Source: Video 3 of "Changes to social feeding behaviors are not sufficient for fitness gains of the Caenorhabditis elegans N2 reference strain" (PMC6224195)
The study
The standard laboratory strain, N2, carries laboratory-derived alleles of two genes, npr-1 and glb-5, that affect foraging and oxygen responses. The authors compare N2 with a near-isogenic strain carrying the ancestral alleles of both genes, and ask how foraging behaviour relates to fitness on agar plates.

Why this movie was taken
It is one of four plate recordings, covering two strains at two oxygen levels (10% and ambient 21%). This one is N2 in 10% oxygen, set with a controlled-oxygen chamber. Worms are on an agar plate seeded with a lawn of E. coli OP50 bacteria. The view is a single greyscale panel with no fluorescent marker; handwriting on the plate is visible at lower right, not clearly readable. The recording covers one generation of growth, about 3 days. Frame interval and scale are not given, there is no printed clock, and many frames in the file are repeats.

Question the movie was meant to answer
How do N2 animals move and distribute themselves on and around the bacterial lawn over one generation in 10% oxygen?

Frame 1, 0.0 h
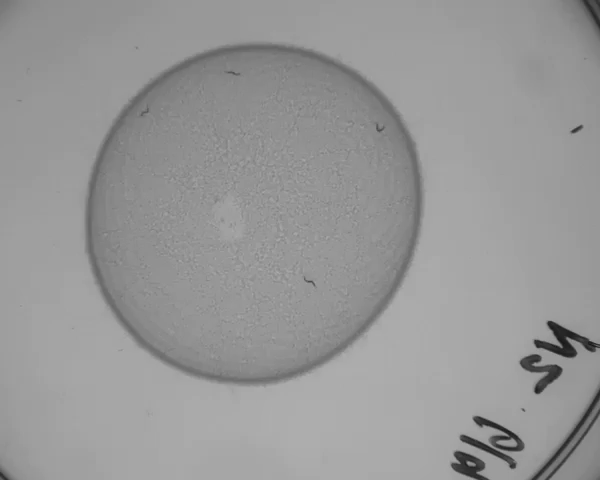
This system pairs *C. elegans* with its food, a lawn of *E. coli* OP50. Each worm crawls by undulation, pumps bacteria into its pharynx, and converts them into growth and eggs. The bacteria also shape the worm's surroundings: in other work, their respiration lowers local oxygen, especially in the thick lawn border, seen here as a dark rim. Worms sense oxygen with neurons such as URX and BAG, where glb-5 tunes responses. URX signals through the RMG hub neuron, which NPR-1 restrains. N2's highly active NPR-1 normally favours solitary feeding across the lawn; ancestral npr-1 promotes bordering and clumping as oxygen approaches 21%. Because 10% lies near the range worms prefer, this plate tests how N2 forages when the pressure to escape high oxygen is weak, while a population grows and depletes its food.

At the start, food is plentiful and worms are few. Four clearly resolved animals lie well apart inside the rim, their bodies bent as in crawling or resting posture, with no clump. That fits solitary foraging, though so few animals make it weak evidence. The small thin patch with dark specks near the lawn centre is probably where worms were placed or bacteria disturbed; whether the specks are eggs is unresolved.

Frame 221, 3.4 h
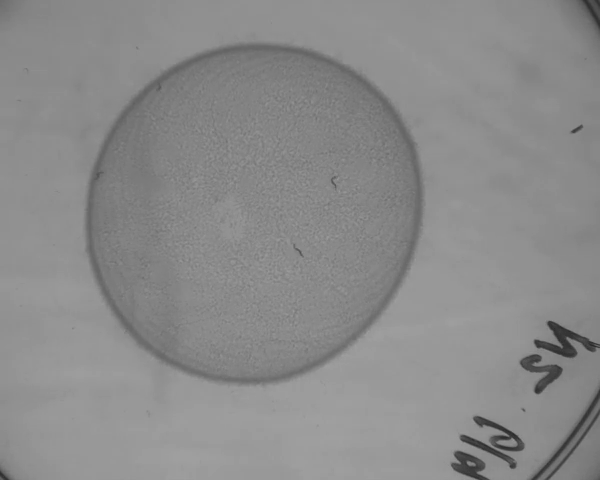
The worms are roaming through abundant food and crossing its border freely, pausing both on the bacteria and just outside them. Within the first quarter of an hour one already lies beyond the lower rim, and over these hours the four spend nearly a third of their time off the lawn. One worm, or close successors, stays within two or three body lengths of one spot just below the border from about 0.7 to 2.0 h, so this is no quick detour. By 3.4 h all four are back: two well apart in the interior and two separately on the border. In other work, worms that leave a lawn usually return within a minute or two and spend about 97% of their time on food (PMC10752585). Low retention here could reflect recent handling, lawn quality or spontaneous exploration; nothing in the frames separates these.

No clump forms, consistent with solitary N2 foraging, though border visits show N2 does not avoid the thick bacteria. Depletion is not evident. The central patch and its specks fade, but probable condensation dims the view, so neither bacterial regrowth nor egg hatching can be concluded.

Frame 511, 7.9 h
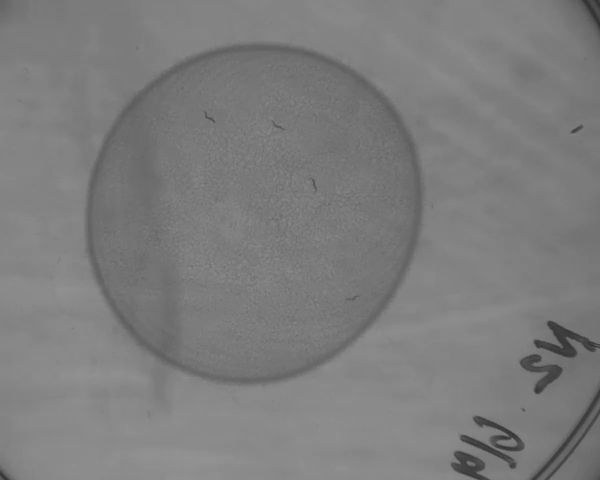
The worms keep foraging individually, with excursions off the food giving way, at least for now, to use of the lawn interior. At 4.1 h one animal is outside; by 4.9 h two are, beyond opposite sides of the rim. One holds within a few body lengths just below the lawn from about 4.8 to 6.1 h, most simply a single long stay off food. From about 6.6 h all four are inside and remain so to 7.9 h, away from the border.

Once there, worms switch between relocating and staying put: near 7.6 to 7.9 h two or three shift by less than a body length over successive intervals of seven minutes or so. That fits the feeding-rich dwelling state, which serotonin promotes in other work, while PDF promotes roaming.

The animals also meet. Three lie within a few body lengths near the centre at 6.4 to 6.9 h, and three come almost into contact in the upper interior at 7.6 h, but they part within minutes. Such brief encounters without aggregation fit high NPR-1 activity and mild oxygen, which probably both weaken any pull toward neighbours or border. With four animals and no visible larvae or depletion, crowding and hunger are unlikely drivers yet.

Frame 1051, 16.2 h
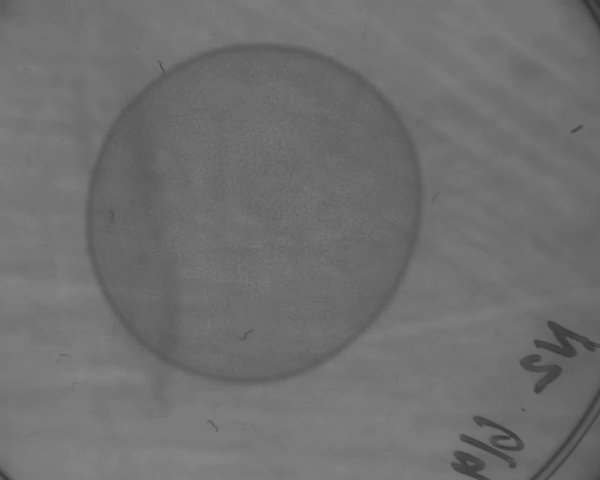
The first offspring are now on the plate, while the adults still forage alone and sample the bare agar despite plentiful food. From about 9 to 10 h small bodies, well under adult length, appear and change position between frames, a few at first and more by 16 h, mostly on the agar below the lawn. At least one is on the food and moves within about four adult lengths of the same region from 9 to 16 h, as a feeding larva would. In other work eggs hatch about 6 to 8 hours after laying (PMC5579267), so these are probably larvae from eggs laid early in the recording or just before it. Haze prevents a count.

The all-interior distribution at 7.9 h was a pause, not a lasting shift. One adult is off the lawn at 9.3 h, two at 10.6 h and one each at 12.0 and 13.4 h; by 14.8 h all four are back, one straddling the border. At 16.2 h two feed apart inside, while one lies just beyond the rim and another farther out. Adults spend roughly a third of their time off food, no more than in the first three hours, so offspring have not yet made them leave more. No adult clump forms, as expected with strong NPR-1 restraint and mild oxygen. The lawn shows no clear grazing yet.

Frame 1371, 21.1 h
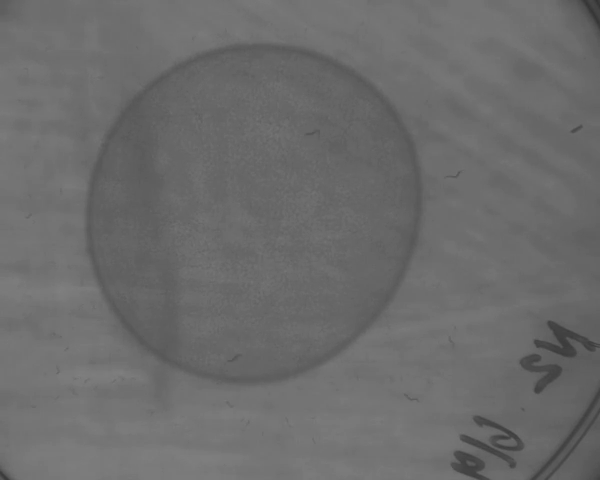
The adults keep exchanging between food and bare agar, and now spend as much time off the lawn as on it. Three are on the bacteria at 17.0 h, three are beyond the rim on different sides at 18.7 h, three are back on food at 19.5 h, and the split is two and two at 20.3 and 21.1 h. A full lawn does not hold them, but scattered exits and prompt returns still suggest independent exploration, not a shared aversion to the lawn.

At 17.0 h two worms appear to lie side by side in the interior, then separate by 17.8 h. Such a passing contact fits N2, in which strong NPR-1 signalling restrains RMG and does not promote lasting aggregation.

Small, faint marks have multiplied on the agar outside the lawn and shift between frames. Some are probably young larvae, with eggs or crawl tracks also possible; larvae on food would be harder to see. The lawn remains visibly ungrazed, so hunger is an unlikely driver of the exits.

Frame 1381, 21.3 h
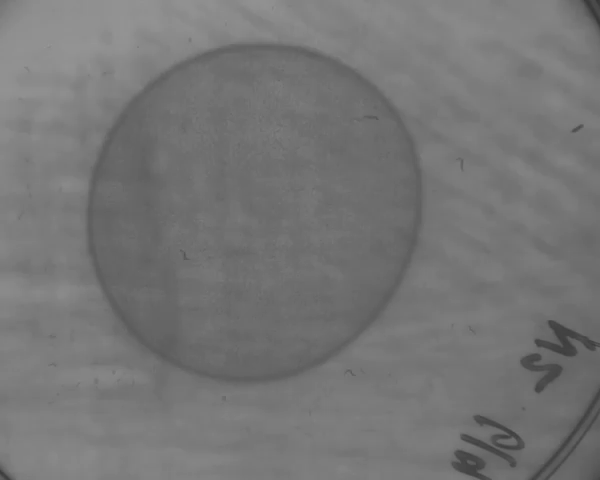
The adults continue to forage singly, again two on bacteria and two on bare agar. Over roughly ten minutes, one lawn worm's position shifts toward the nearby border, and another worm now lies well inside the food. One outside worm has only bent and reoriented near its earlier site, while the other off-food animal lies close to the lower rim. The unchanged split need not mean that the same individuals stayed put: in other work, adults can crawl centimetres in this time, so unseen exchanges are possible.

The small bodies on the agar have rearranged within these minutes, some now beyond the opposite side of the lawn from most of the earlier ones. This strengthens the case that several are crawling larvae, because eggs and tracks would stay in place, though clearer imaging may also reveal more of them. They are probably young larvae searching for food, possibly hatched from eggs laid during adult excursions. Neither clumping nor grazing is evident.

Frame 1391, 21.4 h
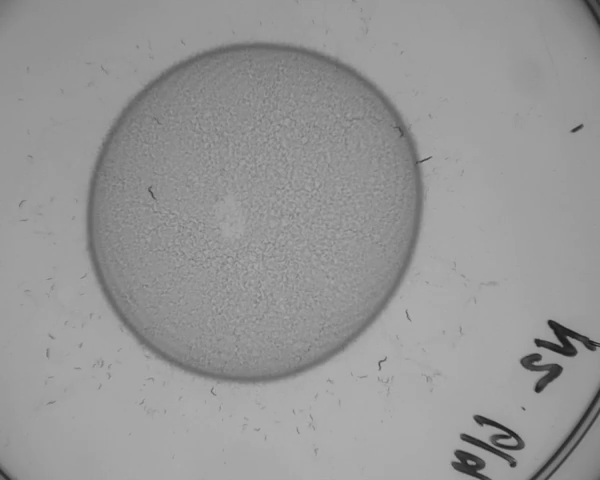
The plate already holds a large brood around the food, with some thirty to fifty small, slender bodies resolved on the agar, densest below the lawn. So many cannot have hatched within minutes: the condensation has cleared and revealed them. Many shift or bend between frames, as crawling larvae would, and most are about a third of adult length, fitting early larvae, though a few older juveniles are clearly longer; some fine, faint lines are probably tracks. Only a handful of small bodies show on the lawn, although a larva as dark as those on the agar would stand out there. Because the adults spend most of their time on food and probably lay many eggs there, most hatchlings on the lawn may be buried in the bacteria, but young larvae may also truly be commoner off it.

The clear view shows four full-sized adults. One crawls from bare agar to the rim and now straddles it, another lies alone at the nearby border, a third turns in the interior and the fourth is outside. Separate border visits without a clump remain consistent with strong NPR-1 restraint of RMG in mild oxygen.

The central thin patch is still present, so its earlier fading was optical, not regrowth. My "ungrazed" claim was too firm: the lawn's fine furrows may be worm tracks or bacterial texture.

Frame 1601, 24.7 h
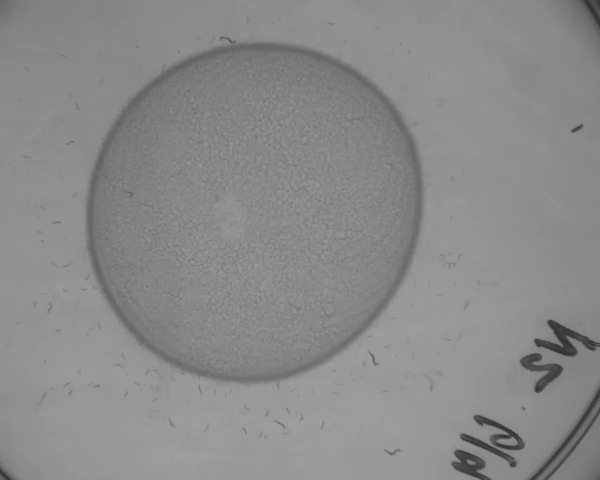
The adults have shifted from feeding across the lawn to occupying its edge and the surrounding agar. Through 23.2 h three full-sized adults crawl separately through the food while the fourth stays outside with a thinner animal about two-thirds as long, probably an older juvenile, so the founders still number four. Two more adults leave by 23.5 h; the last is still inside the lower lawn at 23.7 h, and from about 24 to 25 h none is resolved in the interior. Scattered exits without a clump argue against aggregation or one shared heading. In other work, young larvae release a pheromone-dependent cue that makes adults leave food more often without depletion (PMC5579267), which could contribute here, but chance overlap of independent trips is also possible, since these adults were leaving the food often before any larvae showed.

A smaller worm, about two-thirds of adult length, is seen repeatedly in the same upper part of the lawn throughout this interval, suggesting sustained feeding if it is one animal. Many larval-sized bodies keep rearranging around the food, but a few faint marks stay fixed, probably tracks or eggs. The lawn shows no clear thinning.

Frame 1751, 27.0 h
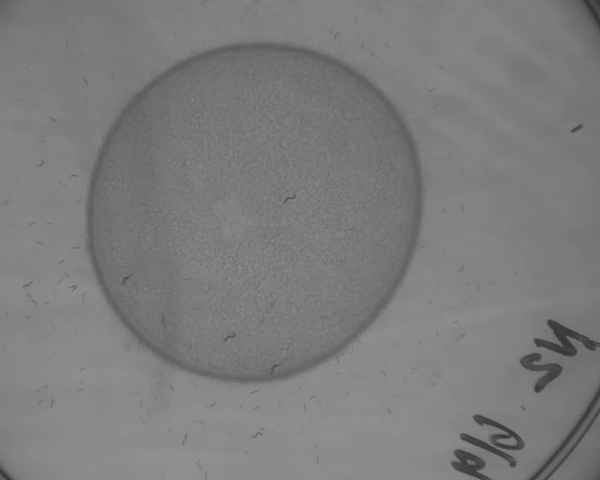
The adults have returned to the food, so the shift to edge and agar I described at 24.7 h was a passing phase of exploration. One large worm is on the lawn at 25.1 h, but most still circulate outside through 25.8 h. By 26.6 h three are spread through the interior, and at 27.0 h four are on the lawn, one near the lower rim. They are spaced apart, as expected for N2. Return despite many offspring suggests that brood-related signals, if acting, do not override food-guided return.

The smaller worm seen on food is not confined to one site: a similar animal appears near the central patch, then farther toward the lower lawn, weakening my sustained-feeding reading.

On the agar, small bodies keep rearranging within loose groups that persist in roughly the same places. Larvae may be lingering where adults laid eggs or carried bacteria, though neither is resolved. Fewer are visible, but dimming prevents inferring a return to food. No thinning of the lawn is clear.

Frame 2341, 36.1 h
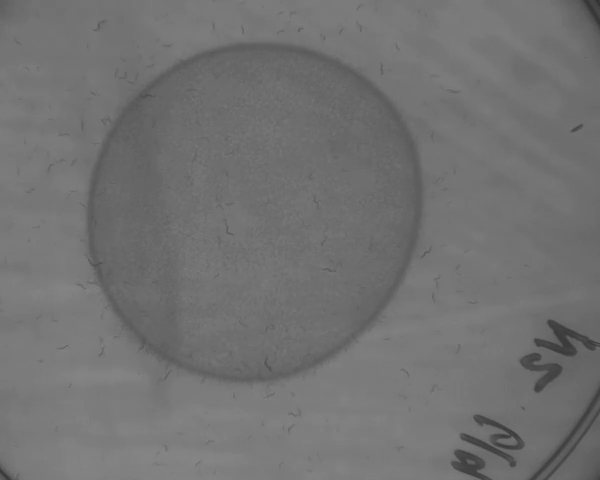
The brood is growing and appearing on the food as well as on the agar, changing the lawn from a feeding ground for a few adults to one shared with their offspring. Allowing for the thickening haze, bodies resolved on the lawn rise from about 25 at 28 h to about 45 at 31 h and 90 at 36 h. Those on the agar also rise, from about 90 to 120 by 33 h, and have barely fallen by 36 h. The lawn's gain therefore cannot be mainly larvae crawling in from the agar: new hatching, and growth of larvae already among the bacteria until they become visible, must supply much of it.

Many juveniles now look longer, about a third to half adult length, as expected if eaten bacteria fuel growth through larval stages; molts are not resolved. The group beyond the lawn's lower border spreads and begins to thin by 36 h, weakening my idea that larvae linger at laying sites.

Adults still move singly between lawn, rim and agar. The denser population forms no clump, consistent with solitary N2 foraging in mild oxygen. Grazing remains unclear.

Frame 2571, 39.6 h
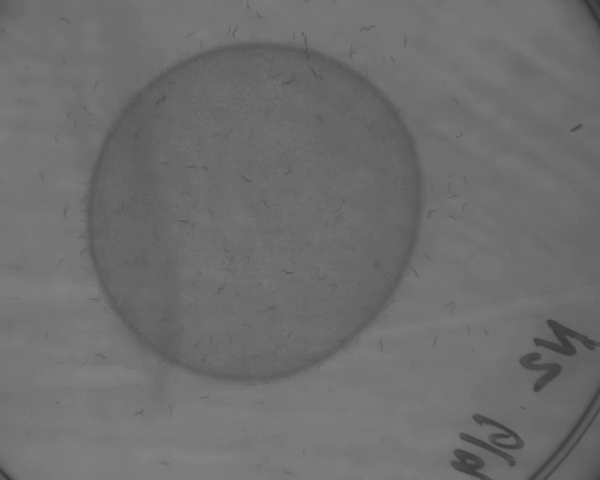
Part of the brood is now moving from bare agar onto the bacteria, so feeding pressure comes increasingly from juveniles. Between about 36 and 38.5 h, bodies resolved off the food fall from about 115 to 100 and those below the lawn fall from about 35-40 to 22, while bodies on the lawn and rim rise from about 90 to 110. The loss and gain are of similar size, and animals beyond the upper border do not thin, so the change is local rather than a general dimming, though haze makes the counts approximate. Probably larvae roaming the agar meet food by chance and are then retained, because sensing bacteria slows them; growth also makes larvae already on food easier to see.

Several juveniles reach or exceed half adult length, fitting mid-larval stages fuelled by feeding, and the size gap to their parents is narrowing, so adults are harder to tell apart. A large worm lies at or just outside the same side of the rim in several frames, as one lingering adult or repeated visitors. Neighbours sometimes come close, but no clump lasts, consistent with strong NPR-1 restraint in mild oxygen. The rim is intact and the interior looks slightly mottled, which is not yet convincing evidence of grazing.

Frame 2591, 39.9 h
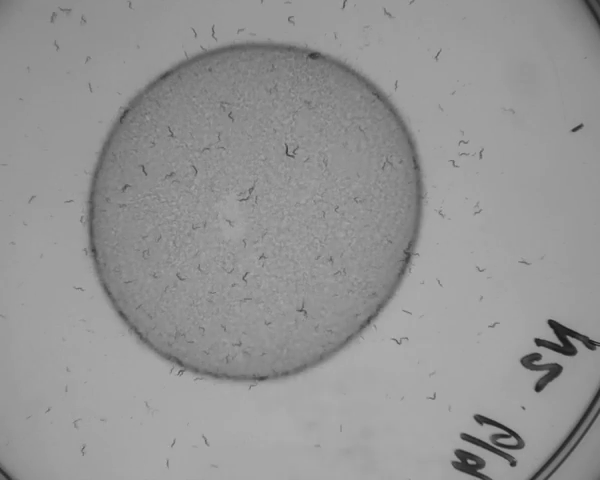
The brood is now feeding right across the lawn while many siblings still roam bare agar, so juveniles make up most of the foragers. With the condensation gone, about 140 bodies are resolved on the lawn and its rim and about 75 on the agar. The agar below the lawn still holds only about 20, half as many as six hours ago, so the local thinning I described at 39.6 h was real; many of the extra small bodies now seen on the food were simply hidden by haze.

Bodies range from a small fraction of adult length to about three-quarters or more, with many near half, as expected if the brood was laid over many hours and is growing through larval stages.

Short bodies also line the rim, and a compact dark spot at the upper border, beside where a large worm lay at 39.8 h, could be a bent adult or a few worms together. Border feeding is therefore commoner than I could see before, but most animals remain dispersed, still fitting strong NPR-1 restraint in mild oxygen. The lawn's granular texture may include feeding tracks, yet its rim persists and food remains widespread.

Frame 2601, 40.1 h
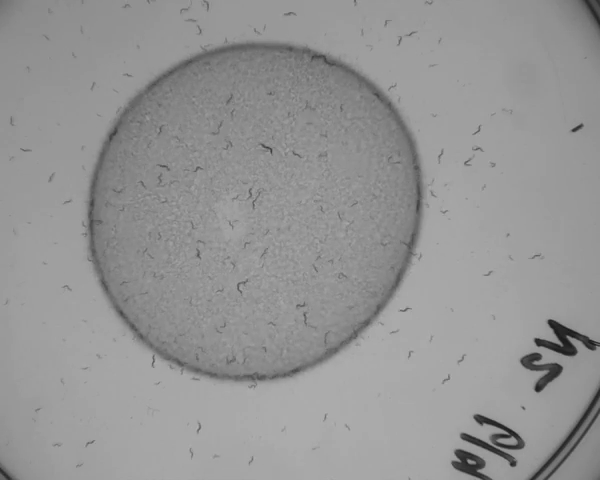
The juveniles are active foragers that mix continuously while the population's overall distribution holds steady. Within minutes, nearly every body I can compare on the lawn or agar has moved or changed its bend, yet worms remain spread across the food and on every side of it. Exits and entries are therefore probably near balance, though individuals cannot be tracked across the gap.

The compact spot at the upper border has opened into a longer, wavy body lying along the rim. This favours my bent-adult reading over a small group, though the animal could have been replaced. It is using the thick bacteria alone.

Two or three worms lie close together near the central patch in both frames, and a loose group persists on the agar beside the lawn, its members rearranged. Neither is a packed clump. With many neighbours to meet, contacts do not build into aggregates, as expected when NPR-1 restrains RMG and oxygen is mild. Growth and grazing would not show over so short an interval.

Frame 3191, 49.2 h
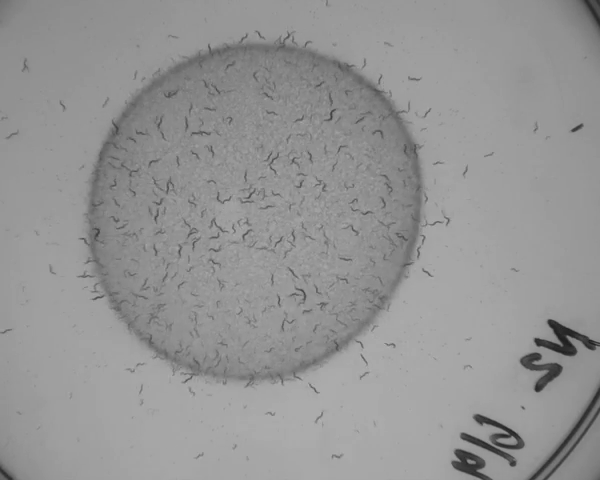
The brood is growing on the food, turning a dispersed population of larvae into a dense one feeding mainly on the lawn. Distinct worms on the bacteria and rim rise steadily from about 140 to 320, while those on the agar stay near 60 to 80 throughout. The plate is clear, so this contrast is secure: immigration from the agar cannot supply most of the gain. Larvae growing large enough to see among the bacteria, with later hatching, probably do. Those still outside become fewer on the farther agar and keep near the border, as food slows and retains wanderers.

Many bodies are longer and darker, overlapping the size of adults, though fine, small larvae persist, as expected from staggered laying.

Worms crossing the rim ring the lawn, yet most spread through the interior; close groups near the centre rearrange without packing. Solitary N2 foraging therefore holds at much higher density. The rim's outer edge has paled, perhaps from feeding there or bacteria dragged outward, but the interior is as opaque as at 40 h, so food remains widespread.

From about 45 h fine specks that stay in place accumulate on the agar. They may be eggs or small bacterial colonies seeded by crawling worms.

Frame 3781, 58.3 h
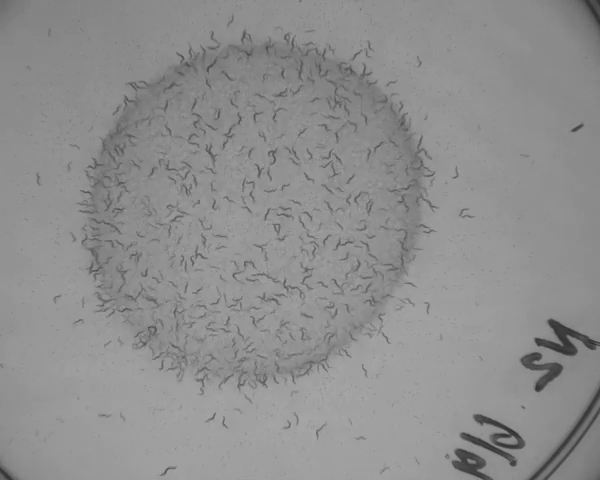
The brood is growing and eating into the lawn, and grazing is now evident. Between about 50 and 52 h the interior loses roughly a quarter of its opacity while the view is clear, so haze is not the cause. The dark border then fails unevenly: its lower side no longer stands out from the interior by about 56 h, while the upper arc is fainter but still distinct at 58.3 h. Pharyngeal pumping by hundreds of larger worms is probably removing bacteria faster than they regrow, with crawling bodies dragging some outward.

Resolved animals on the lawn level off near 370 to 380 from about 54 h, although touching bodies make that a minimum. Many worms now match the founders in length, and fewer fine ones remain, fitting late larvae and young adults.

Many worms straddle the border, densest along its lower side, where the rim is lost first, yet the interior stays occupied throughout. Small tangles at the rim at 58.3 h are minor exceptions to solitary N2 foraging. Numbers on the agar hold near 60 to 80 without a mass exit, so remaining bacteria probably still retain most animals. The fine specks on the agar exceed 400 by 52 h and hold still for over half an hour, so most are probably eggs or small bacterial colonies rather than crawling larvae.

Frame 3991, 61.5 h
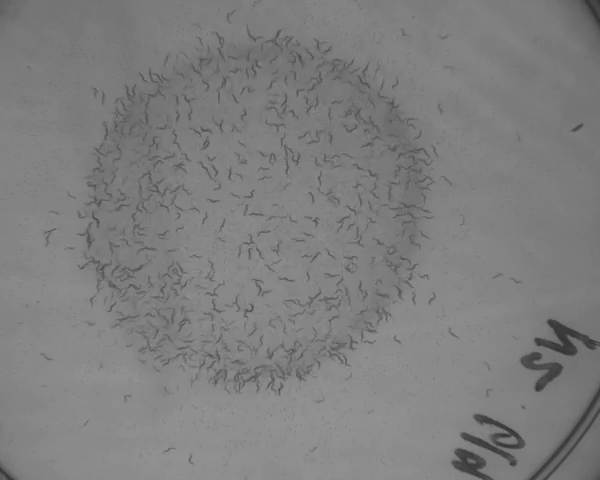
The worms are shifting from the thinned lawn centre into the remaining bacteria of the broad outer belt, so grazing is now shaping where they feed. The centre was evenly occupied at 58.3 h. From about 59.9 h gaps open there, and by 61.5 h it is paler and more sparsely populated, while worms pack more densely around much of the border, especially its lower side. The thick upper border, still a fairly smooth band with few worms within it at 59.4 h, is then invaded and frays.

Worms in the centre probably exhaust the thinner bacteria first, speed up, and roam until thicker food slows them. Food-dependent retention could therefore produce this bordering without weaker NPR-1 restraint of RMG, though lower local oxygen in the crowded belt could also contribute. Loose groups form and rearrange, but none becomes a compact, lasting clump. Few animals are on the outer agar, so there is no mass exit: enough food probably remains to hold them. Growth over these three hours is not resolvable.

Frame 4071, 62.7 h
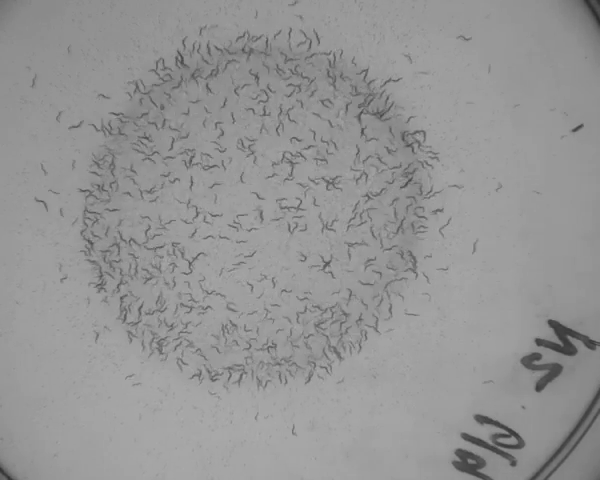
The worms are holding the pattern of a crowded outer belt and a sparser centre through constant exchange, not by settling in place. Nearly every comparable body moves or rebends within minutes. The emptiest patch of the centre shifts from one part to another, and by 62.7 h worms are again fairly numerous in its upper half. The centre is therefore not simply emptying, and my picture of worms exhausting it and leaving was too one-way. They probably crawl quickly across thin residual food and slow where bacteria remain thicker, so traffic continues while more time is spent in the belt.

Two or three animals touch in small knots within the centre, including a star-shaped group at 62.7 h, but earlier knots have dispersed, as expected when NPR-1 restrains RMG. Scattered worms lie just beyond the border on both flanks, without a mass exit, so food probably still retains most. The belt looks paler on parts of its inner side, which could be grazing, but clearing haze prevents certainty.

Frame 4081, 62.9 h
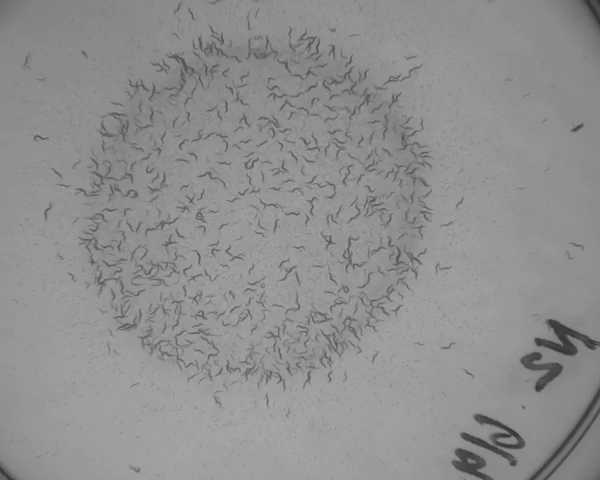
The worms keep the crowded belt and sparser centre while continuing to trade places. Within about ten minutes nearly every comparable body has moved or rebent, and worms now spread further into the middle and leave the emptiest ground in the lower centre. This supports traffic across thin residual food, with longer stays where bacteria remain thicker, over a one-way retreat.

Several animals are curled into tight loops, probably during deep turns. In other work, worms reorient this way when food runs low, but single frames cannot give a turning rate.

The ring of worms at one flank of the rim has opened, while another looped group has formed on the opposite flank. A small knot persists near the former star-shaped one, perhaps with different members. Such brief contacts still fit strong NPR-1 restraint.

Fine specks are clearer in the worm-poor centre, as on the agar. On the agar they have built up since about 45 h and hold still, so most are not crawling larvae; eggs and small bacterial colonies carried out by worms remain possible, and they do not establish a second generation. There is no mass exit.

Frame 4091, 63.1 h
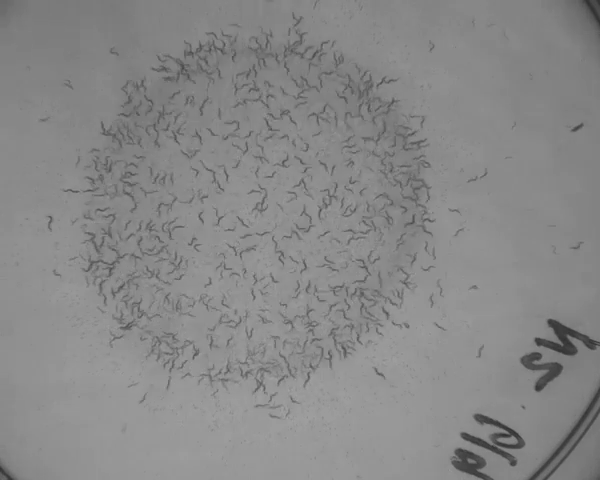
The worms have refilled the emptiest part of the lawn within about ten minutes, while the crowded outer belt persists. The lower centre, worm-poor at 62.9 h, now holds many separate, extended bodies, spaced about as widely as those in the upper centre. The same ground had emptied and filled over the preceding 45 minutes, so this is one swing of a continuing traffic rather than a lasting return. Nearly every comparable worm has moved or rebent. Thin patches in the centre are therefore probably temporary gaps, not places worms abandon once bacteria run low. Worms probably cross this thinner food quickly and slow in the thicker belt, where body cover is about half as high again or more, but speed cannot be measured across this gap.

The small central knots have loosened or been replaced by other brief contacts, and the looped groups on both flanks have broken up, consistent with strong NPR-1 restraint of RMG. Fewer tight loops are visible, so the curling I noted does not show a sustained rise in turning. A few worms straggle beyond the lower border and flanks, without a mass exit. Specks fade on lawn and agar alike, which is probably optical, so their identity remains open.

